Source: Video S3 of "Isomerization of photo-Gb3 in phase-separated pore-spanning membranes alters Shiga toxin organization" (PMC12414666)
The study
The authors build artificial, cell-free lipid bilayers over a silicon nitride substrate with closed 3 µm pores (micro-cups). The bilayers contain 20 mol % photo-Gb3, a Shiga toxin receptor glycolipid carrying an azobenzene group that UV light switches from trans to cis and blue light switches back. They test how lipid geometry affects membrane and toxin organization.

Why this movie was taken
It is the experiment with bound, Cy3-labelled Shiga toxin B subunit (STxB, 300 nM), irradiated with UV-A (365 nm), then blue light (435-460 nm), 15 s each. Left, red: ATTO655-DOPE, a lipid dye that prefers the liquid-disordered phase. Middle, blue: calcein, a water-soluble dye trapped in the cups under intact membrane; it also absorbs blue light. Right: merge, where the additional green is presumably STxB (no separate STxB panel). Round areas are freestanding membrane over pores; the area between is supported membrane. Confocal microscopy; printed clock 0 to 27.10 min; scale bar 4 µm.

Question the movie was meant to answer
Do the lipid dye, the trapped calcein and the STxB distribution over the pores change during the illumination sequence, and if so how and when?

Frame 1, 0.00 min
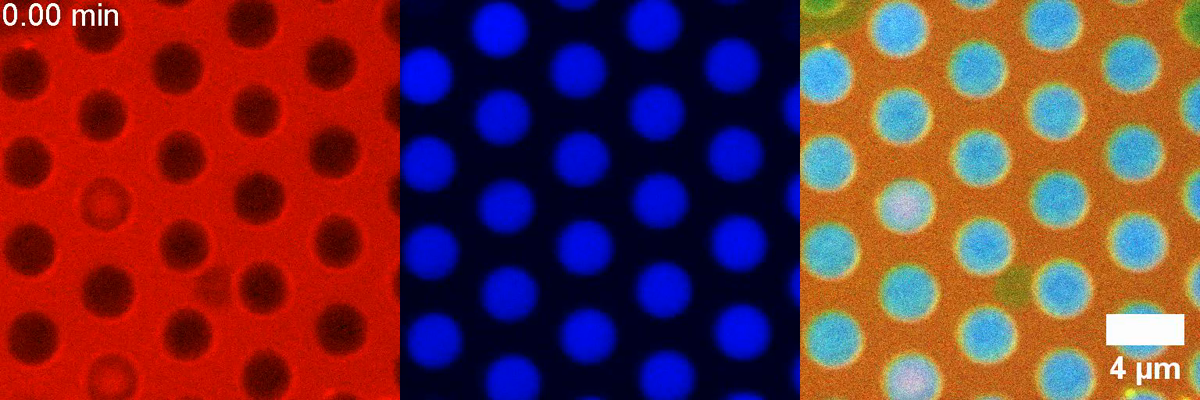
This is a cell-free model of the membrane that Shiga toxin meets: one lipid bilayer lying on silicon nitride and spanning closed cups, each holding a small sealed volume. STxB, the toxin's receptor-binding pentamer, can bind up to 15 Gb3 molecules, and with ordinary Gb3 in supported membranes it binds the liquid-ordered (Lo) phase (PMC8071800). Here Gb3 carries an azobenzene. UV should bend it to cis, probably loosening lipid packing, and blue light should restore trans. The experiment asks whether this reorganizes lipids and toxin, and whether the bilayer stays sealed.

At the start, the membrane is intact and laterally segregated. Every cup in view retains calcein. ATTO655-DOPE fills the supported bilayer but is depleted over most pores, where STxB is enriched and evenly spread, so the freestanding membrane is probably Lo, with disordered (Ld) membrane around it. Two pores instead hold more ATTO655-DOPE, and their membrane is probably at least partly Ld, yet they carry about as much STxB as their neighbours; they look paler in the merge only because lipid dye is overlaid. Strong toxin signal over a pore therefore does not by itself mark Lo membrane. Since these two lie over similar cups, optics alone cannot explain the dark pores. A small dye-poor, moderately STxB-richer patch on the supported membrane, about 3 µm² in area, suggests that Lo domains can also sit outside pores.

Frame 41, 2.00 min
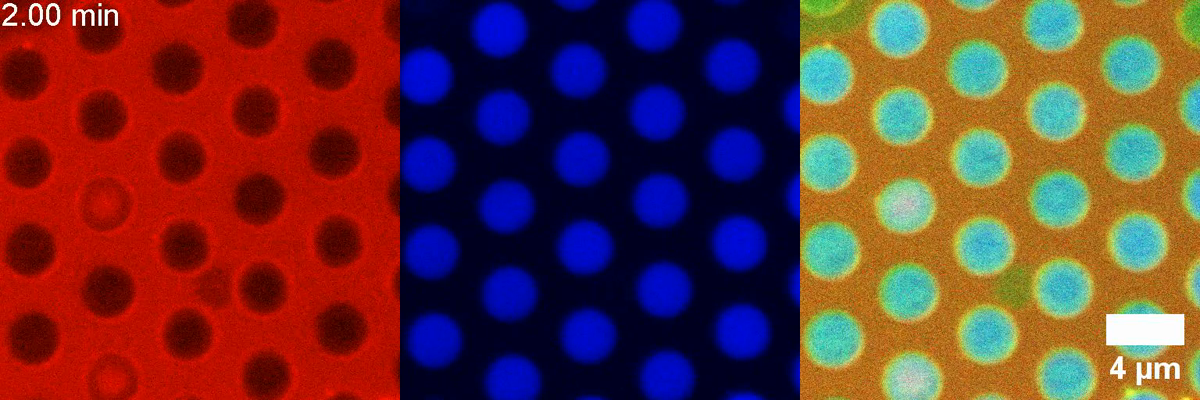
The segregated membrane holds steady for these two minutes. Pores that were poor in ATTO655-DOPE stay poor, the two dye-rich pores keep their dye, and the small STxB-rich patch on the supported bilayer neither moves nor grows. Each freestanding membrane therefore keeps its probable Lo or mixed character, and the patch is probably held in place by substrate drag. STxB stays evenly spread within every pore, so neither lipid nor toxin yet shows a response to light.

The STxB signal itself brightens, by roughly a quarter over pores and support alike, and levels off by about 2 min. More toxin binding from solution is one possibility, a change in Cy3 brightness another; because both membranes gain equally, STxB is not redistributing into the pores.

Calcein fades by about 14%, by a similar fraction in all cups. A ruptured membrane would probably empty a single cup within seconds, so this is most likely photobleaching of a fixed dye pool that sealed cups cannot replenish; a slow leak common to all cups is less likely.

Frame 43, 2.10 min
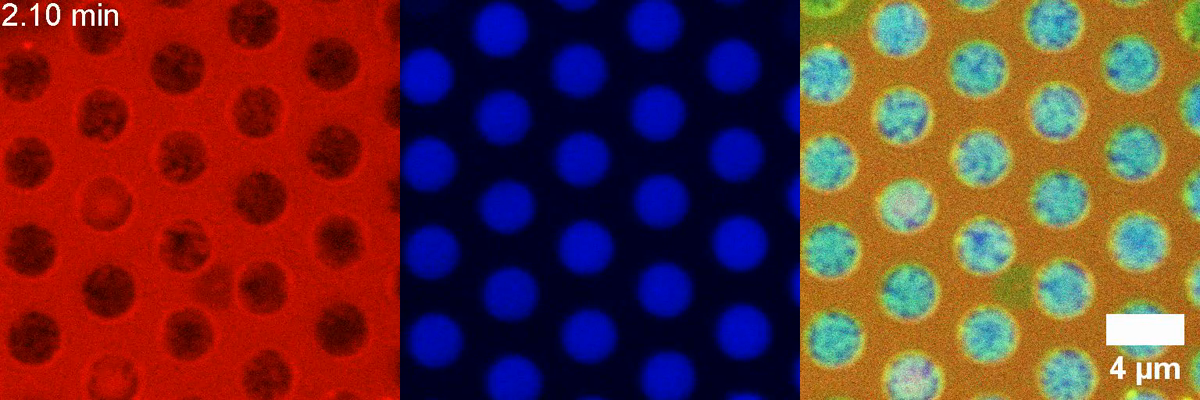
The freestanding membranes lose their uniformity: between 2.00 and 2.05 min, within one printed 3 s step, ATTO655-DOPE and STxB both become patchy across nearly all the formerly dye-poor pores. A disc marker shown in the 2.05 min frame probably signals the UV-A pulse, and the clock probably skips the 15 s exposure. ATTO655-DOPE over these pores climbs from about 51% to 60% of its level on the support, in the pore interior as well as near the rim, which argues against Ld membrane simply flowing in from the support.

STxB breaks up into a network around toxin-poor gaps a few tenths of a micrometre wide, and its mean signal over pores falls by about 16% with no matching loss on the support. The toxin-poor gaps are the places that remain poor in ATTO655-DOPE; where the dye has entered, the toxin is strong. STxB is thus not being pushed out of dye-rich membrane. Cis photo-Gb3 probably packs like an unsaturated Gb3, which shifts toward Ld membrane in vesicles (PMC6899692), and may carry its toxin into dye-permeable membrane, leaving Gb3-poor gaps. Toxin light leaking into the dye channel, or membrane bulging out of focus, could also make the patterns match, but leakage cannot explain dye rising while toxin falls.

The two dye-rich pores also develop toxin gaps, mainly toward their edges. Calcein drops by about 12% across the pulse, similarly in every cup, and stays smooth, which fits extra bleaching without rupture. The supported membrane and its STxB-rich patch show little change.

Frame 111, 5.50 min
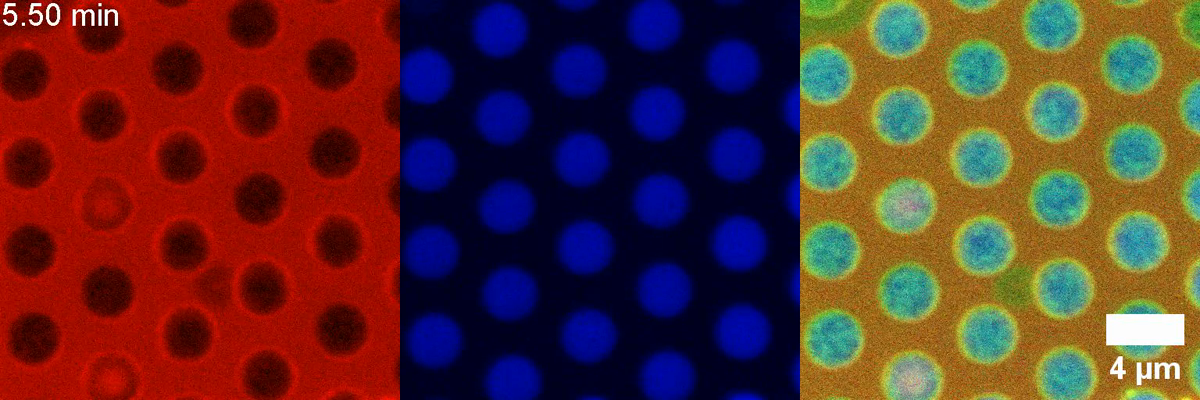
The lipid dye recovers, but the toxin does not. Over the dye-poor pores ATTO655-DOPE falls back to its pre-pulse share of the support level by about 2.75 min and settles below it, near 46%, by about 4 min; the coarse dye-rich areas fade over the same time. The membrane has therefore become somewhat poorer in dye than before, although less toxin light leaking into the dye channel could account for part of this.

STxB keeps a patchy distribution over all these pores. Toxin-poor gaps a few tenths of a micrometre wide form, shift and vanish within roughly ten seconds, and the fluctuation is about three times stronger than before UV. Calcein beneath stays smooth and the supported membrane shows no such fluctuation, so this is mobile toxin and membrane in the freestanding areas. A weak matching pattern remains in ATTO655-DOPE. The pulse has thus turned an even toxin layer into a fluctuating one. Persisting cis photo-Gb3, which lowers the cost of mixing or loosens toxin clusters, would explain it; a softer, undulating membrane is another possibility.

Mean STxB signal over pores keeps falling, by about a quarter at 3.0 min relative to the level before the pulse, while the support is unchanged to that point, so bleaching alone is unlikely; toxin may be unbinding or spreading. A faint toxin-richer ring emerges at the pore edges by 5.50 min.

The two dye-rich pores and the supported STxB-rich patch persist. All cups keep their calcein, which fades together, supporting bleaching over leakage.

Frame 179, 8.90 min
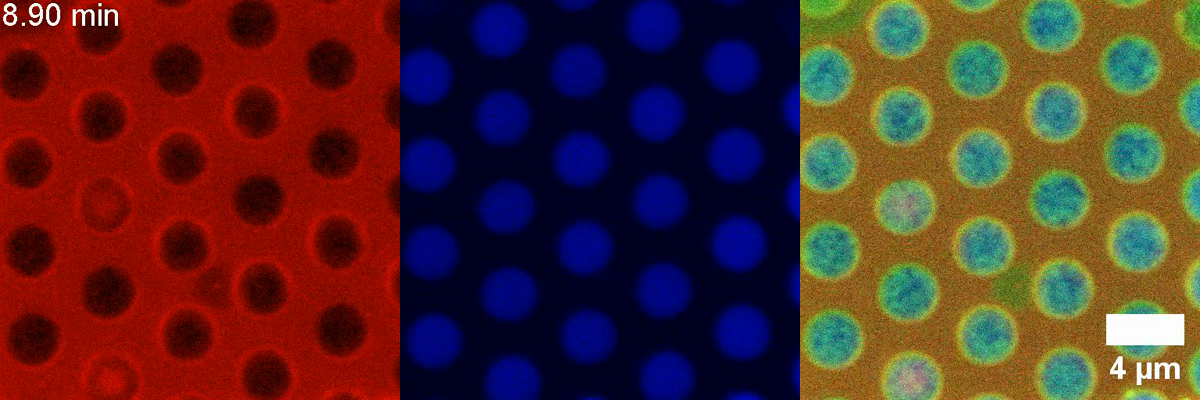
The toxin layer over the pores goes on fluctuating without relaxing back to its even state. In these 3.4 minutes STxB-poor gaps keep opening and closing within the freestanding membranes, each lasting around ten seconds, with a contrast that does not fade. ATTO655-DOPE over the same pores stays low, at a steady 46% of its level on the support, with only faint mottling that follows the toxin, so there is no new burst of dye entering. The lipid burst was a transient, but the loss of toxin uniformity was not.

This favours photo-Gb3 that has not fully returned to trans. Many simple azobenzenes take hours to revert in the dark, so cis lipid could easily last this long, although the light exciting calcein may hold a mixture of both isomers.

The two dye-rich pores keep more dye in their centre than just inside the rim, so they may be Ld domains bordered by Lo membrane rather than wholly Ld. Their toxin has by now become patchy as well. The STxB-rich patch on the support stays in place and quiet, probably because substrate friction damps such motion.

Calcein dims gradually in every cup, with no sudden loss, and ATTO655-DOPE dims too. Continued bleaching over sealed cups still fits best.

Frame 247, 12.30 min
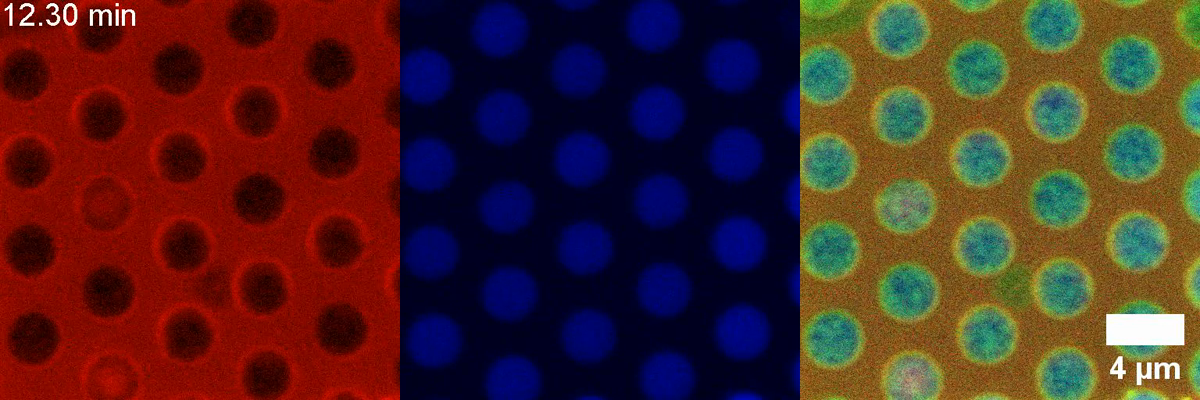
The freestanding membranes remain in the fluctuating state, about ten minutes after the pulse. STxB-poor gaps and toxin-rich patches continue to exchange places within seconds in every pore that can be followed, including the two dye-rich ones, and their contrast is slightly higher than at 8.90 min. Patches a few tenths of a micrometre wide do not merge into one large domain. That is more like composition fluctuations close to a mixing boundary than like ordinary phase separation, which would be expected to coarsen; binding and crowding of the toxin itself may also limit their size.

The larger lipid pattern is unchanged: most pores stay poor in ATTO655-DOPE and probably largely Lo, the two dye-rich pores keep their dye, and the STxB-rich patch on the support holds its place. Fast local fluctuation therefore coexists with stable segregation between pore and support, perhaps because pinning at the rims and substrate drag keep that border fixed.

Calcein continues to dim gradually in every cup, which still fits bleaching of a trapped pool. The cup under one dye-rich pore is slightly dimmer than its neighbours, but it was already so at 8.90 min and shows no sudden drop. A small extra leak through its probably Ld membrane is possible, but rupture is not supported.

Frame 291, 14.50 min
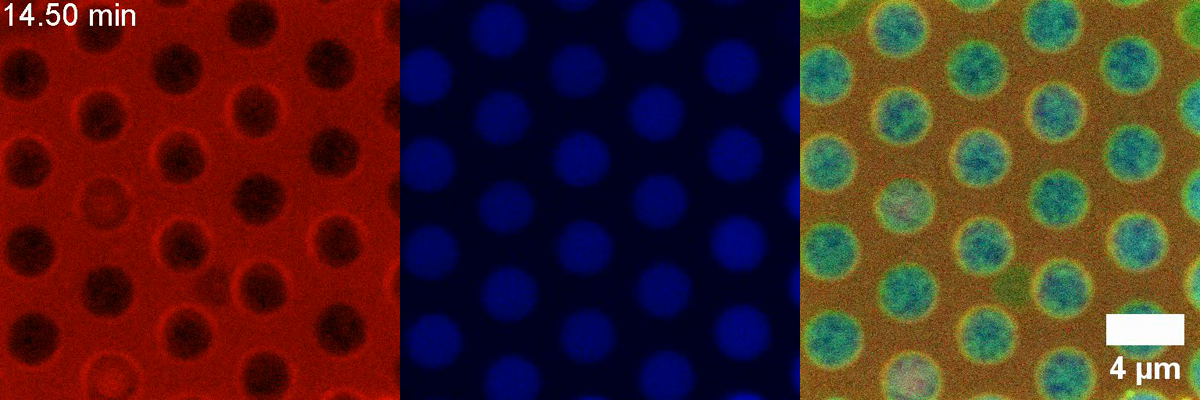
The bilayer keeps its fluctuating toxin layer, with no second lipid response over these 2.2 minutes. STxB-rich and STxB-poor patches go on rearranging from frame to frame in all the freestanding membranes, without building up anywhere. Imaging noise is an unlikely cause: patches persist and change across several consecutive frames, the calcein beneath is smooth, and the supported membrane does not show them. Their contrast, now four to five times that before UV, has crept upward, so after twelve minutes there is no sign that the toxin layer is returning to its original evenness. Photo-Gb3 is therefore probably still partly cis, though the pattern cannot report the isomer state directly.

The dye-poor membranes otherwise remain probably Lo, the two dye-rich pores keep their ATTO655-DOPE, and the STxB-rich patch on the support holds its place.

Calcein has fallen to a little over a third of its starting level, gradually and in every cup, and none empties. The cup under one dye-rich pore is now among the dimmest, but some cups under dye-poor membrane have lost as large a fraction, and the cup under the other dye-rich pore is typical. This weakens the suggestion of an extra leak through Ld membrane and leaves uneven bleaching as the simpler explanation.

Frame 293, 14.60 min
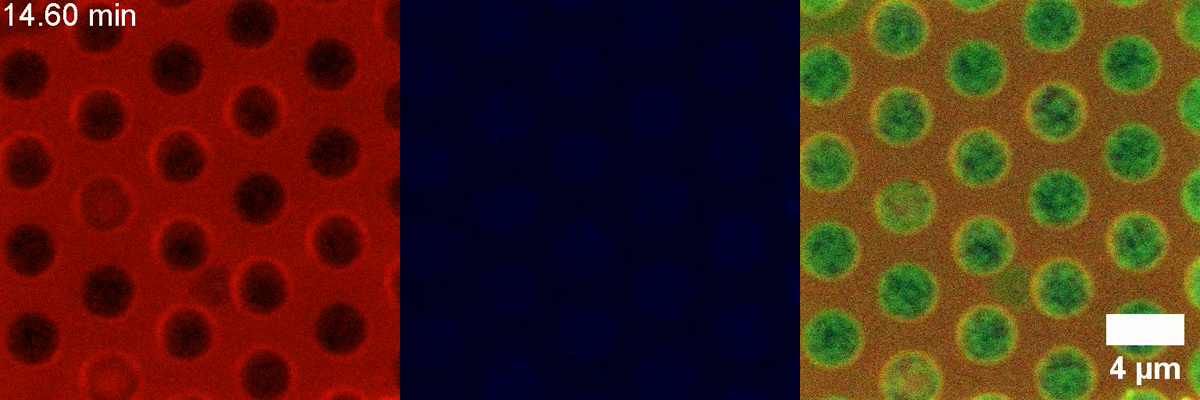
Every cup loses nearly all its calcein signal within one frame step, between 14.55 and 14.60 min, while the bilayer above stays in place. Simultaneous loss beneath dye-poor and dye-rich membranes alike points to the blue pulse bleaching the trapped dye, which absorbs that light; the clock may skip the 15 s exposure. Companion bilayers without labelled toxin lose most of their calcein at the blue pulse too, so toxin is not needed for it. Simultaneous leakage is less likely, but calcein can no longer report on sealing.

Blue light does not restore the even toxin layer. STxB stays patchy in the freestanding membranes, in a new arrangement, as expected when the clock skips time, and with contrast at least as high as before. STxB signal dims by about 10%, over pores and support alike, which fits bleaching of Cy3. ATTO655-DOPE shows nothing like the burst after UV-A: its level over the dye-poor pores is unchanged, and the two dye-rich pores keep brighter centres, with at most a small flattening in one.

With calcein gone, STxB can be compared directly: its signal over the two dye-rich pores is similar to that over the dye-poor ones. Toxin enrichment thus goes with the freestanding membrane rather than with how much lipid dye it holds.

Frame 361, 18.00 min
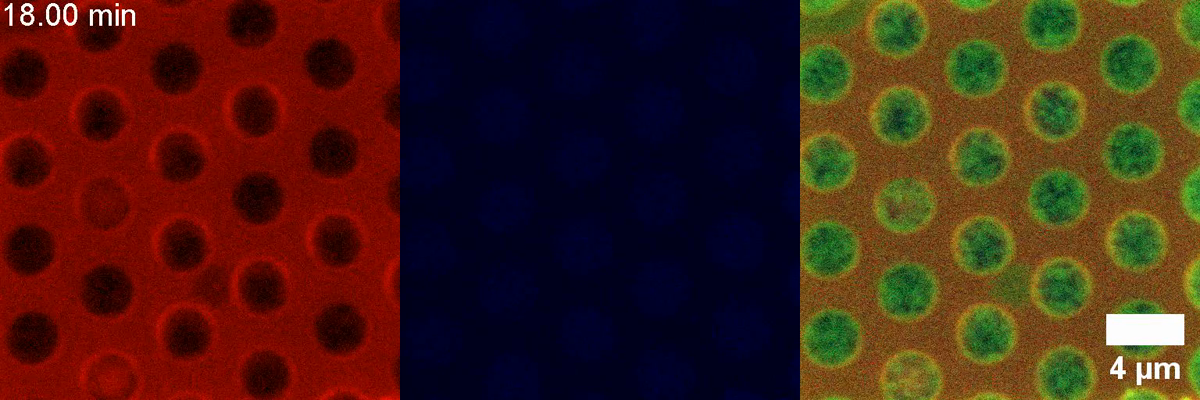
The toxin layer goes on fluctuating after blue light, with no delayed return to evenness over these 3.4 minutes. A second disc marker at 14.65 min confirms that the calcein loss belongs to the blue pulse. STxB-poor gaps, some close to a micrometre long, keep forming and closing within seconds over dye-poor and dye-rich pores alike, and their contrast stays higher than just before the pulse. If blue light returned most photo-Gb3 to trans, that was not enough to rebuild the uniform layer. Blue light may leave a fraction of cis lipid, or the toxin and lipids may have rearranged in a way that switching back does not undo.

The freestanding membranes that were poor in ATTO655-DOPE remain so and are probably still largely Lo. STxB signal is similar over them and over the two dye-rich pores, which keep dye-richer centres. The supported STxB-rich patch holds its place.

Calcein does not recover, as expected if the trapped dye was irreversibly bleached. The faint signal left over the cups stays level, but it could be background or crosstalk, so it cannot show whether the cups are still sealed.

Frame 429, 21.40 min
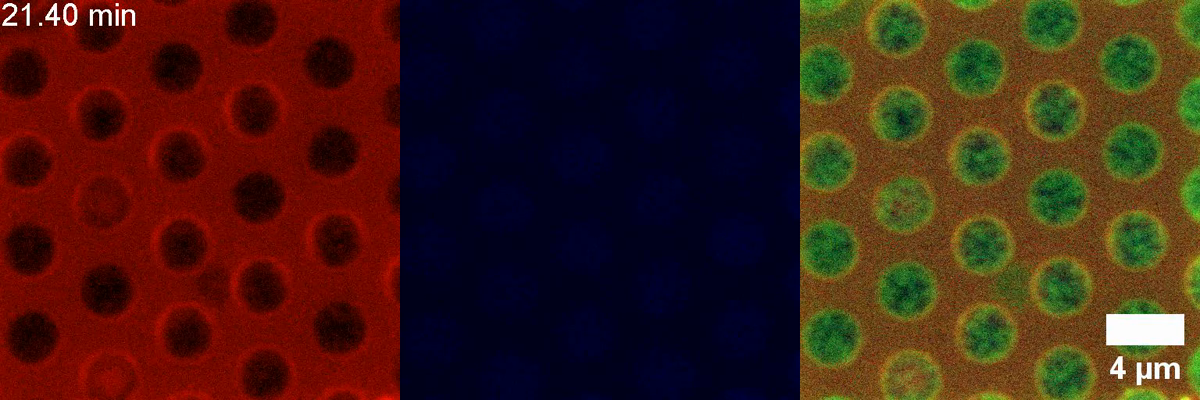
The bilayer holds its large-scale pattern for another 3.4 minutes while the toxin over the pores keeps fluctuating, still with no response that could be assigned to the blue pulse. The dye-poor freestanding membranes stay low in ATTO655-DOPE, and the supported STxB-rich patch stays in place.

STxB-poor gaps, most of them a few tenths of a micrometre wide and some extending to about a micrometre, change position within roughly ten seconds without growing. They are coarser than the pixel-scale grain over the supported membrane, and the lipid dye shows a weak pattern that matches them, so membrane and toxin probably fluctuate together; toxin light in the dye channel or membrane moving out of focus could contribute to the match. Their failure to coarsen suggests that they are continually forming and dispersing. Contrast relative to the dimming STxB signal is still rising slowly, so this is a lasting property of the membrane since UV rather than a decaying disturbance.

Both dye-rich pores still show an ATTO655-DOPE-richer centre inside a dye-poorer margin, so each probably holds Ld membrane bordered by Lo. Their toxin level and patchiness resemble those of the other pores. Calcein stays near background and says nothing about sealing.

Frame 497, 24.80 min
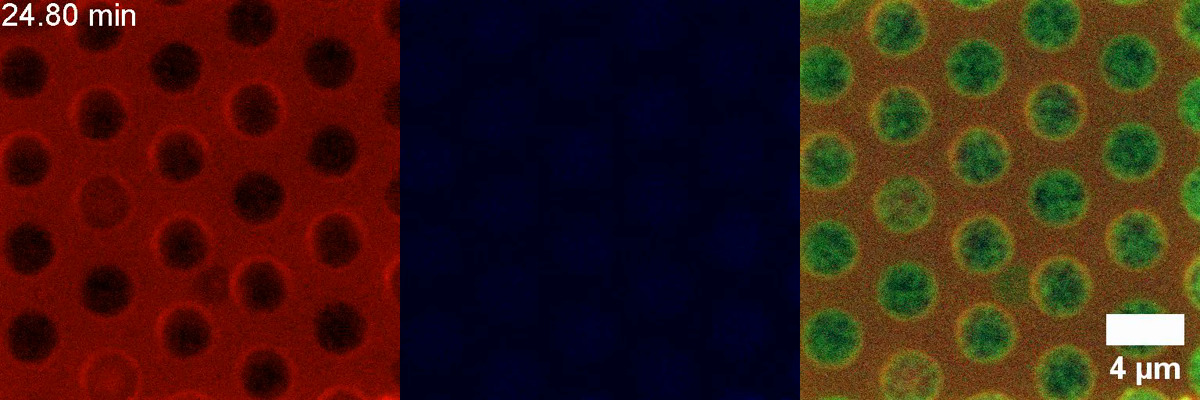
The bilayer keeps the same state about ten minutes after the blue pulse. STxB-rich and STxB-poor patches over the pores still rearrange between frames without coarsening, at a contrast similar to that at 21.40 min and far above that before UV. The two dye-rich pores carry about as much toxin as the others and fluctuate as they do. The supported STxB-rich patch neither spreads nor dissolves.

Many pores also keep a rim where ATTO655-DOPE and STxB are both bright in the merge. The two signals do not peak in the same place: the toxin ring lies at the pore edge, and a fainter dye ring about 0.3 µm outside it, on the support. A narrow boundary between toxin-rich freestanding membrane and dye-rich supported membrane, blurred together by the optics, would give this order; extra membrane where the bilayer bends over the edge may add to it. The fixed position of the rims fits a feature set by the substrate, even though the toxin ring became prominent only after UV, as the pore interiors lost signal.

Calcein stays near background and remains uninformative about sealing.

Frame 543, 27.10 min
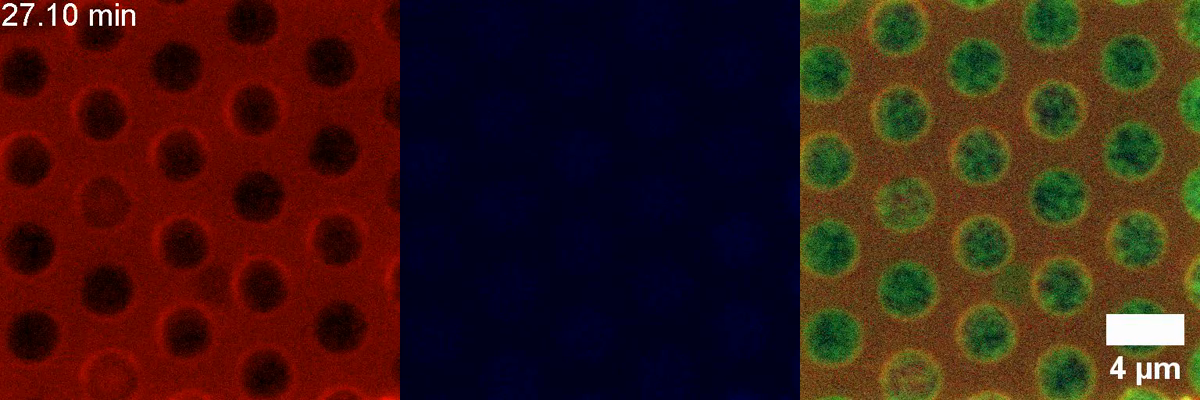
The movie ends with the toxin layer still fluctuating over every pore, 25 minutes after UV-A. STxB-rich and STxB-poor patches keep exchanging places at about six times the contrast seen before UV. In one dye-poor pore a toxin-poor area recurs near the centre; sparser toxin or membrane bowed out of focus could explain it. The dye-poor freestanding membranes remain probably largely Lo, the two dye-rich pores carry similar toxin, and the supported patch holds.

Overall, the UV-A pulse produced two responses. ATTO655-DOPE entered the pores in patches within seconds and was back to its earlier level in under a minute on the printed clock, then settled slightly lower. STxB, evenly spread before UV, broke up in the same frame and never became even again; its patches tended to coincide with the dye-rich areas rather than avoid them. Photo-Gb3 bent to cis probably makes the receptor behave like an unsaturated lipid and destabilizes the even layer. The blue pulse mainly removed calcein signal, probably by bleaching, so sealing is supported only up to 14.55 min. It did not reverse the toxin response within the remaining 12.5 minutes. Because there is no unirradiated stretch of the same length here, slow effects of imaging light cannot be fully excluded, but the abrupt onset ties the response to UV-A.

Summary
This cell-free bilayer spans sealed cups. STxB, which binds several photo-Gb3 molecules at once, is concentrated and evenly spread over the pores, where ATTO655-DOPE is mostly depleted. Those freestanding membranes are probably Lo, surrounded by Ld supported membrane. Two pores hold more dye but a similar amount of toxin. Between 2.00 and 2.05 min, at the UV-A marker, dye enters nearly all the dye-poor pores in patches and the STxB layer breaks up. Toxin-poor gaps coincide with dye-poor membrane. Cis photo-Gb3 probably packs like an unsaturated receptor and mixes with disordered lipid. The dye returns to its earlier share by about 2.75 min and settles slightly lower, but STxB stays patchy to the end: gaps a few tenths of a micrometre wide form and vanish within about ten seconds without coarsening. Calcein fades in every cup, with a step of about 12% at UV-A, then nearly disappears between 14.55 and 14.60 min, probably bleached by the blue pulse. Blue light does not restore the even toxin layer. Supported membrane, including its STxB-rich patch, shows little change, probably because of substrate drag.

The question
The movie answers this largely. The lipid dye changes transiently: over the dye-poor pores it rises from about 51% to 60% of the supported level at UV-A, is back by 2.75 min and near 46% by 4 min. STxB changes lastingly: its mean over pores drops about 16% at UV-A and it turns from even to fluctuating, with contrast about three times that before UV and rising slowly to about six times; part of the rise may reflect dimming. This pattern also appears in the STxB-only record of the same pores. Calcein fades, steps down at both pulses and ends almost at background; bleaching is more likely than leakage, so sealing is supported only until 14.55 min. No clear lipid response and no reversal of the toxin response follow blue light. Pulse times come from disc markers; the clock probably skips the exposures.

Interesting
1. The toxin layer never becomes even again, although the lipid dye recovers in under a minute and blue light follows at 14.6 min. Remaining cis photo-Gb3, an arrangement that switching back cannot undo, or imaging light holding an isomer mixture could explain it. I am confident of the persistence, not of the cause. Repeating with longer blue exposure, and with calcein excitation off, would separate these.

2. After UV, STxB is strong where ATTO655-DOPE is strong inside the pores, opposite to simple Lo binding. In other vesicles unsaturated Gb3 shifts toward Ld, and toxin followed a Gb3 with a bulky labelled chain into Ld (PMC6899692). Toxin light leaking into the dye channel or membrane moving out of focus could contribute. My confidence is moderate. Sequential imaging without Cy3, or a second Ld dye, would test it.

3. Two pores keep a dye-richer centre and dye-poorer margin over similar cups, yet carry as much STxB as the others and fluctuate similarly. Rim pinning or the pores' formation history may trap Ld membrane, and toxin enrichment may depend on freestanding geometry as well as phase. I am confident of the difference in dye, moderately of the phase. Melting and re-cooling the bilayer would show whether the same pores differ again.

